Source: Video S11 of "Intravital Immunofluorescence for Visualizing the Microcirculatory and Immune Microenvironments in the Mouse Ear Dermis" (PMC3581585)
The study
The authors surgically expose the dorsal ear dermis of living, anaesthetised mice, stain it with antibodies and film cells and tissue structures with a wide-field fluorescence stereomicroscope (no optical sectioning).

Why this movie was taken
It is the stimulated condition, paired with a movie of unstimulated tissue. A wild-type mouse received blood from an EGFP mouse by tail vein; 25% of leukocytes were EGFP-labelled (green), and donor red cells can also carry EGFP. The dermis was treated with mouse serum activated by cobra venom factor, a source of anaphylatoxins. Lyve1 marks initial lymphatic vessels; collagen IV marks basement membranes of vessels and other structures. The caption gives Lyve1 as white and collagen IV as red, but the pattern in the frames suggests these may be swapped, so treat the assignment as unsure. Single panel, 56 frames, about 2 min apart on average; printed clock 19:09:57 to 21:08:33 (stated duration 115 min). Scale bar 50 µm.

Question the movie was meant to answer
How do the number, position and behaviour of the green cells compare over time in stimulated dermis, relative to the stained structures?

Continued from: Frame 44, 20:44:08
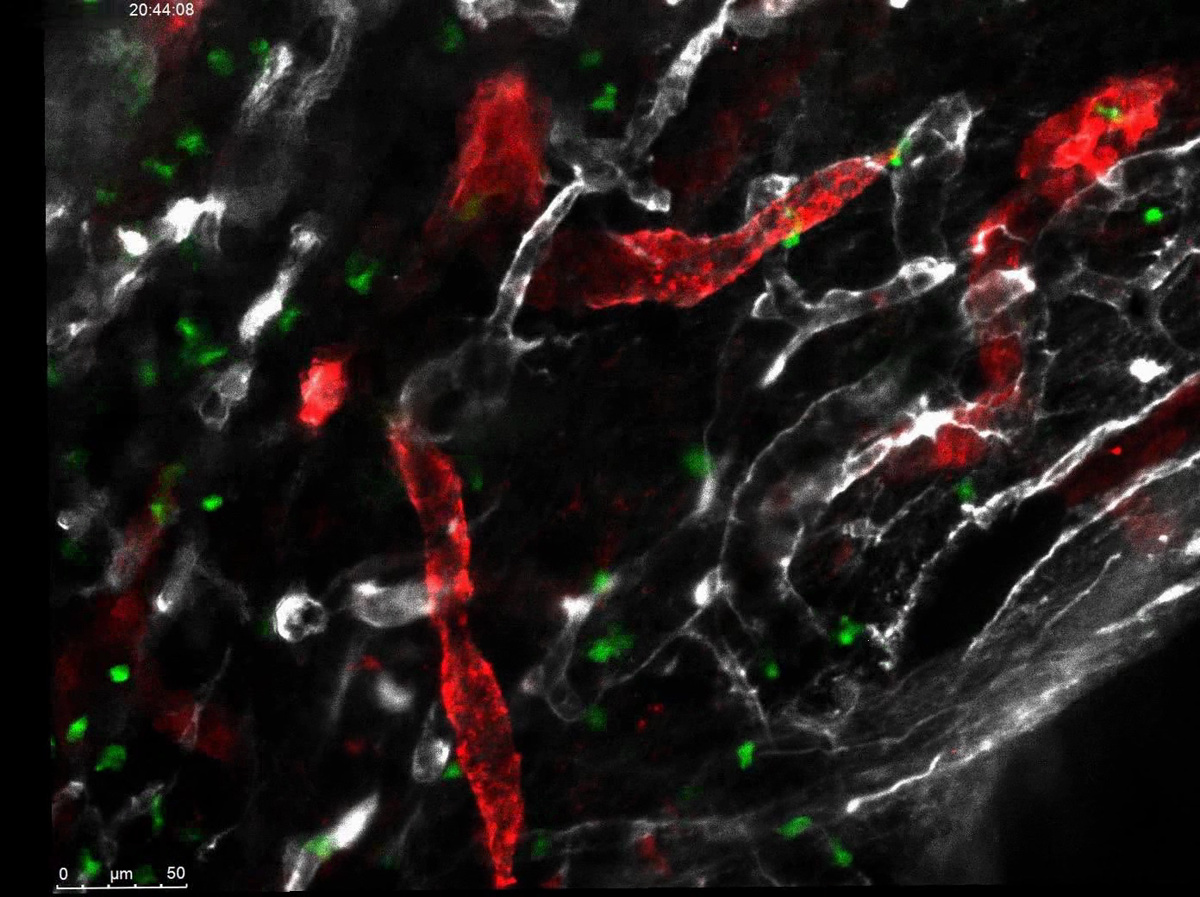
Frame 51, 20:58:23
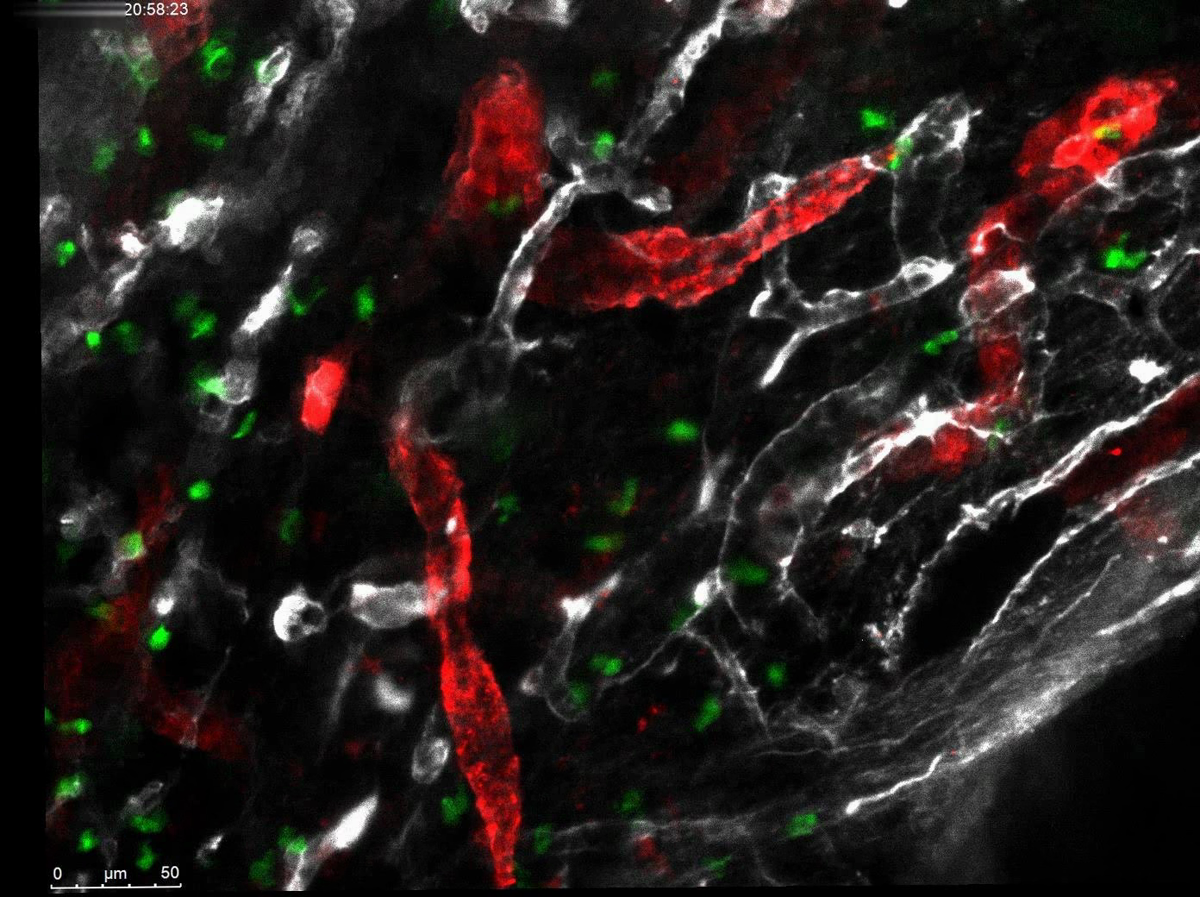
Donor leukocytes keep visiting lymphatics, but these contacts are now diverging, which suggests that touching a lymphatic does not commit a cell to entering it. The cell on the upper-right Lyve1-positive segment has stayed within its outline for about 22 minutes, wandering some 15 µm back and forth, so it is crawling slowly rather than fixed in place; it could be inside or on the surface. The cell straddling the tapered lymphatic instead crossed its width within about six minutes, slid along the opposite flank and moved off, so it probably passed over or under. At that lymphatic's tip the long-held cell has moved by only a few micrometres, which makes it the most firmly arrested of the candidates.

On the left, a file of touching bodies separated within minutes. One cell reached a ring-shaped collagen IV-lined profile and is now spread against it, consistent with adhesion or crawling on basement membrane. Another approached at about 6 µm per minute, then stalled, doubled back slightly and elongated.

I count roughly 50 bodies against about 45 before, so recruitment still outpaces any loss.

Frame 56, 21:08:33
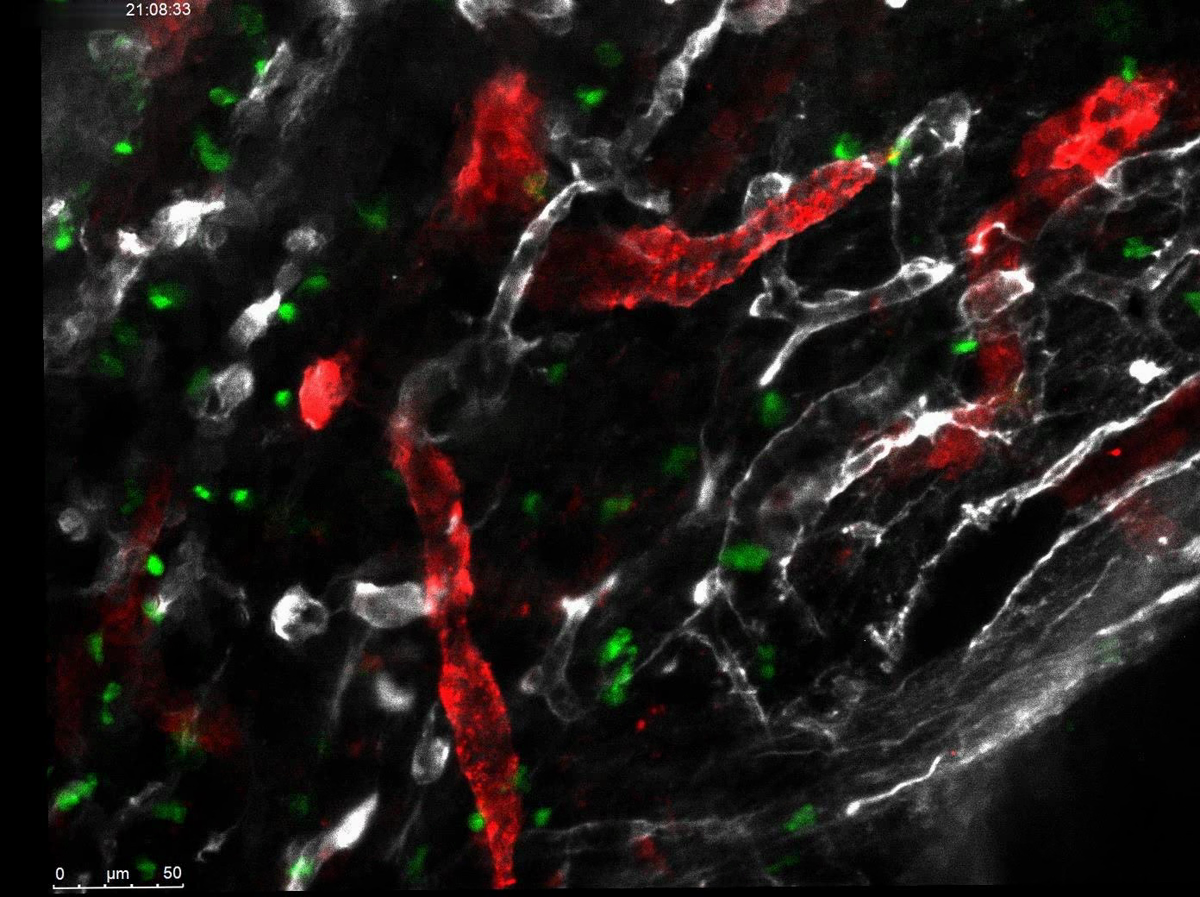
The donor leukocytes keep searching, and most do not settle in lymphatics. The cell on the upper-right lymphatic reaches its upper edge by 21:00:25 and sits just outside two minutes later. Continuous steps make it very probably the same cell, so it took about 25 minutes to cross from one side to the other, which fits slow crawling over the surface better than entry. Another, still overlapping the broad upper lymphatic, creeps toward the flank opposite the one where it arrived. Only the cell at the tapered tip remains arrested.

On the left, one cell climbs a collagen IV-lined flank at about 5 µm per minute, then stalls. Another crawls at about 3 µm per minute from the ring-shaped profile to beside the isolated Lyve1-like body. A third barely moves for ten minutes. In the centre, several cells string out and then form a short column within and across the outline of the wide collagen IV-lined vessel, so they may share a local cue or be adhering to its wall.

I count about 50 bodies, little changed over this interval but severalfold above the initial half-dozen. The paired unstimulated movie shows no comparable rise over four hours, which supports recruitment into stimulated dermis, although no wall crossing was resolved and these are single recordings.

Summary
Dermal blood vessels supply leukocytes, which crawl through the matrix, while lymphatics can drain them. I read the hollow branching profiles as collagen IV and the broad segments as Lyve1, reversing the caption. In other work, the anaphylatoxin C5a attracts and activates neutrophils and monocytes, and endothelium then holds passing cells.

At 19:09:57 about six donor EGFP bodies were scattered in the tissue. By 19:24:11 most were crawling, up to about 10 µm per minute, so they were probably leukocytes. Counts reached about 12 at 19:38:25 in softer focus, 17 at 19:47:12 after a nine-minute break and refocus, 25 at 20:01:26, 30 at 20:15:40, 45 at 20:44:08 and 50 at 20:58:23, then levelled off to 21:08:33. Cells appeared mostly on the left first, then populated the nearly empty centre and right. They alternated runs, slow crawling along vessels and long pauses, without a strong shared direction; the typical speed was only about 2 µm per minute. Net recruitment from blood is the likely cause, but migration from outside the field could contribute, since no wall crossing was resolved.

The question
The movie answers most of this. Visible donor cells rose severalfold, and they spread from a few scattered sites to most of the exposed dermis (compare 19:09:57, 20:15:40 and 21:08:33). Focus does not explain it: after 19:47:12 the left side roughly tripled while vessels there became no sharper, and the right was sharpest at the start, when it was almost empty. In the unstimulated movie (Video S10), counted the same way over a similar area, about ten bodies or fewer were present throughout four hours, with no rise. That supports an effect of the serum, although it compares single recordings.

Cells repeatedly paused at or followed collagen IV-lined vessels, one holding at a right-hand wall from 19:55:19 to about 20:48, yet many crawled between them. Overlap with Lyve1-positive lymphatics became more frequent by 20:44:08, but three cells crossed a lymphatic's outline and came out on the far side, after 4 to 25 minutes, and none was shown to enter. Without optical sectioning, inside, above and below cannot be separated.

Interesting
1. One cell stays where a collagen IV-lined loop meets a lymphatic's tapered tip. It can be followed without a break from 19:47:12 to the end, stretches along the wall, slides about 10 µm onto the tip near 20:40 and then arrests. This may be an entry site, perhaps where an initial lymphatic becomes a vessel with fuller basement membrane, as collecting vessels have (PMC7841202), or simply firm adhesion. High confidence that it is one cell after 19:47:12, low for entry. Confocal z-stacks and chemokine blockade (CCL21, for example) would test it.

2. Cells gather near the central branches, visible at 20:44:08 and as a short column at 21:08:33. Leukocytes may be relaying attractants to one another, as swarming neutrophils do with LTB4 (PMC7372224), sharing a tissue path, or adhering to the wide vessel whose outline they overlap. Low confidence, because the group is small. Ly6G labelling, an intravascular tracer and LTB4 receptor blockade would distinguish these.

3. Collagen IV outlines keep their overall pattern while cells accumulate, so recruitment may not require widespread basement membrane loss. In mouse cremaster venules, neutrophils use and enlarge small regions where laminins and collagen IV are sparse (PMC3448630). Moderate confidence for large-scale stability, none for fine gaps, which lie below this resolution. High-resolution imaging of venule walls with laminin staining and an intravascular tracer would show crossing sites.

